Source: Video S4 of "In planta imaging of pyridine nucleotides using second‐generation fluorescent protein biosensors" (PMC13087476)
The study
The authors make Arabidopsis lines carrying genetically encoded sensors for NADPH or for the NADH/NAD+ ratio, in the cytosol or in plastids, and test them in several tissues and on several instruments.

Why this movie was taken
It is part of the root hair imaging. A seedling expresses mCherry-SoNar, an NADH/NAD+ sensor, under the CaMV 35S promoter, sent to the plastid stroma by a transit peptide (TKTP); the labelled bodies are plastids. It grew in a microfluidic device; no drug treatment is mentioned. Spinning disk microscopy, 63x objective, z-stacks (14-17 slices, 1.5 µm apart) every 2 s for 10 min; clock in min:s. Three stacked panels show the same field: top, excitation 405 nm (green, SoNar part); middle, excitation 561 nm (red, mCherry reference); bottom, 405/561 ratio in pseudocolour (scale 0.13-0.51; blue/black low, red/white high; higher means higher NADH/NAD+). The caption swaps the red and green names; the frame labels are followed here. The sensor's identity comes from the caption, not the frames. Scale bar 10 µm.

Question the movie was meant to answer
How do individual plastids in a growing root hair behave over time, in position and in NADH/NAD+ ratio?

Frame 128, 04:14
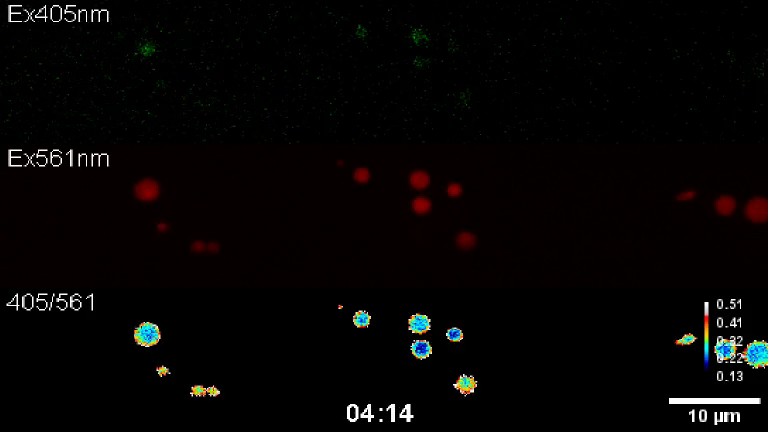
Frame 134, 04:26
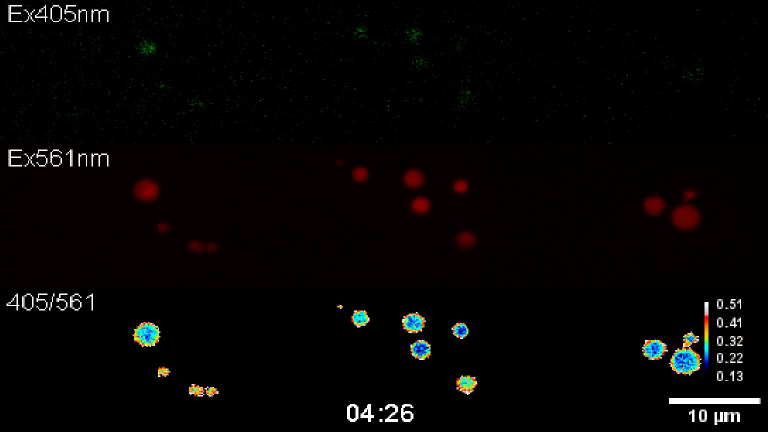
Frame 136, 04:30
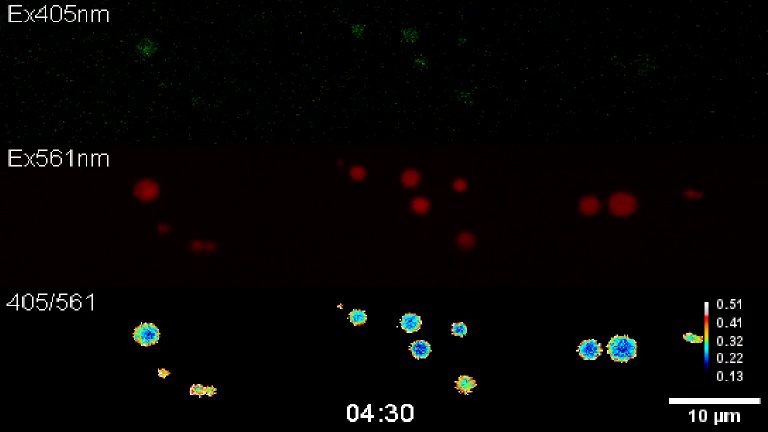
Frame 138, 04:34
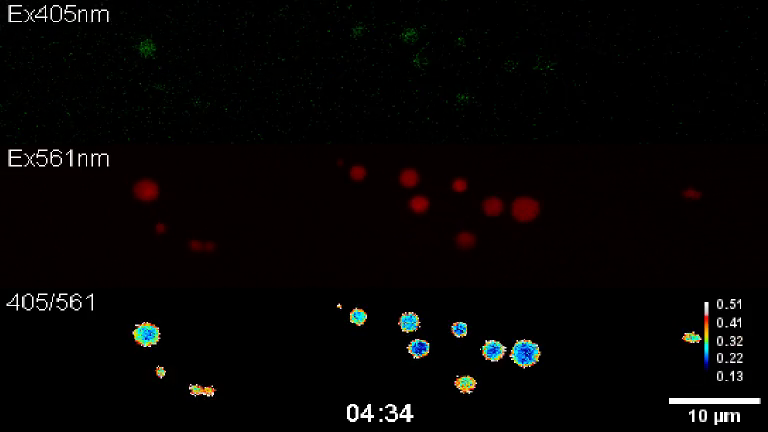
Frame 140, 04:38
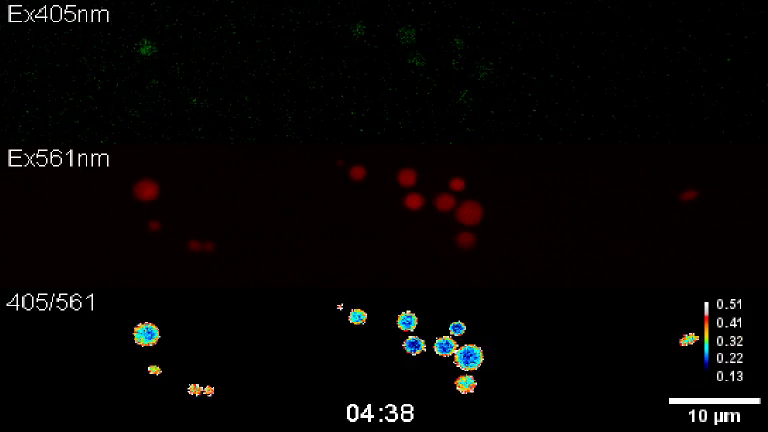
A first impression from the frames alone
Parked plastids begin moving before the second pair of travellers reaches them. Seen: between about 04:00 and 04:30 the two upper cluster plastids creep roughly 1.5 µm in the direction the newcomers will travel, while those newcomers are still about 20 µm or more away. The bright plastid just below stays put. From 03:58 the small partner leaves the other way, and the slender plastid already looks stretched along the hair at 03:42-04:00. Inference: activity may have restarted over tens of micrometres, by actin remodelling, a flow that runs ahead of its cargo, or a slow shift of the vacuole, with the fast pair as one consequence. Movement in both directions and the still plastid argue against field drift.

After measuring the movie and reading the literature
Parked plastids stir before fast plastids arrive
In one root hair, five resting plastids began to shift or stretch one after another, in both directions, before two fast plastids reached them; this is real, but it is most likely ordinary stop-and-go motion, and one hair cannot show whether a wider change in the cell set it off.

What is missing comes first. Nothing here tests cause: there is no actin, vacuole or flow marker, and one hair with one such passage. What is seen is an order of events.

The parked plastids do move before the travellers reach them. Against a neighbour that holds within 0.1 um, the two upper plastids shift 1.9 and 1.7 um by 4:30, with step noise of 0.05 um. The upper-left one had moved at most 0.45 um in any 36 s before 3:58. It starts at 4:00, before the travellers are visible, and takes its main step while they are more than 30 um away.

One part of the observation is wrong: the bright plastid below moved first, 1.2 um between 3:36 and 4:00, and then stopped. The small partner reversed at 3:58, squeezed past the upper-right plastid and went 4 um the other way. The slender plastid stretched from 3:32 and did so at no other time in the movie. So five of five named plastids changed, but one after another and not together.

Flow ahead of the cargo fits badly: neighbours 3-8 um apart move oppositely or not at all. The upper pair's steps correlate (r 0.50, p 0.02), as on a shared strand, but not always, and the opposite-sign correlation with the partner is as strong.

Did activity restart over tens of micrometres? I cannot tell. Against it: no speed correlation beyond 15 um in this hair, no significant bunching of restarts in 3 of 3 hairs, and no excess of restarts ahead of fast runs in 2 of 2 other hairs. For it: the slender plastid's unique stretch, and three restarts before 2 of 2 traveller entries versus about one expected, though a tenth of all windows match that. An injection test shows that the correlation would miss one brief episode affecting half the plastids. The earlier traveller pair is a mixed replicate: one plastid ran towards it, the upper ones ignored it.

The paper reports slow and fast movements only. Figure 5F shows this passage from about 4:24, after most of the shift; its plots and the supplements hold no motion result. The nearest paper opened tests indirect coupling between organelles in leaf cells and favours actin bundling over flow; bidirectional root-hair transport is known.

I conclude: a real sequence in one hair, most likely local stop-and-go motility (about 65%), with a hair-wide episode still open (about 25%).

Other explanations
- Hair-wide restart (actin remodelling, vacuole shift), about 25%. For: the unique, simultaneous slender stretch; 3 vs 1 restarts before 2 of 2 entries; mild bunching. Against: no positive speed correlation beyond 15 um in main (0.009, -0.008) or beyond 30 um in S6; none in S5; bunching not significant in 3 of 3 hairs. Power: one injected 45-s episode in every plastid raises main to about 0.06-0.07, but in half of them only to 0.01-0.02, which would be missed.
- Flow running ahead of cargo, about 3%. For: UL, UR and the bright plastid go the travellers' way. Against: the partner goes 4 um the other way, the bright plastid (3 um from UR) stops, the lower one (8 um) never moves, and UL pauses 4:14-4:24 while the travellers near. UR does not fully pause (step at 4:18).
- Push or recoil from the partner passing UR, about 5% as sole cause. For: timing and opposite sign. Against: UL, 5 um further off, moves earlier and further than UR.
- Drift, focus or tracking error, about 2%: fixed neighbour, low noise, both directions.

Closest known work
Nearest opened paper: PMC13680970 (passages). Speeding up mitochondria raises movement of other organelles in Nicotiana leaf cells; the authors favour actin bundling over hydrodynamic flow. Same question of indirect coupling; different cell and a perturbation. Left as new: only the order and timing of plastid restarts in one unperturbed root hair.
- PMC3953408 (opened): bidirectional mitochondrial movement along actin bundles in Arabidopsis root hairs; same cell, no restart timing.
- PMC10726010 (opened): plastids move and extend with the ER; accounts for stretching; small epidermal chloroplasts.
- PMC4591342 (opened): inert tracer streams with organelles; leaf cells.
- PMC2694364 (abstract only): actin turnover needed for mitochondrial movement in root hairs.
No paper was found reporting parked plastids stirring ahead of travellers, in a search limited to open titles and abstracts.

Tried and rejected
- Drift, focus, repeated frames: rejected.
- Speed correlation as a test against a hair-wide episode: power check shows it misses a single half-hair episode, so its null is weak.
- Clustering of restarts: p 0.067 (main), above 0.88 (S5, S6) at 60-100 s.
- Restarts ahead of fast runs: no excess in S5/S6 at two thresholds. The automatic tracks in main miss the fast pairs; 4 slower runs there gave 0 vs 0.4 expected, so the two entries were set by hand.
- First pair (f45) as replicate: one plastid crept from about 1:14 and ran towards it from 1:38, when it was about 45 um off; UL and the then-parked upper plastid did not respond, and one moved only after 1:44.
- First slender-shape script failed (nearly all frames rejected); redone in a check.

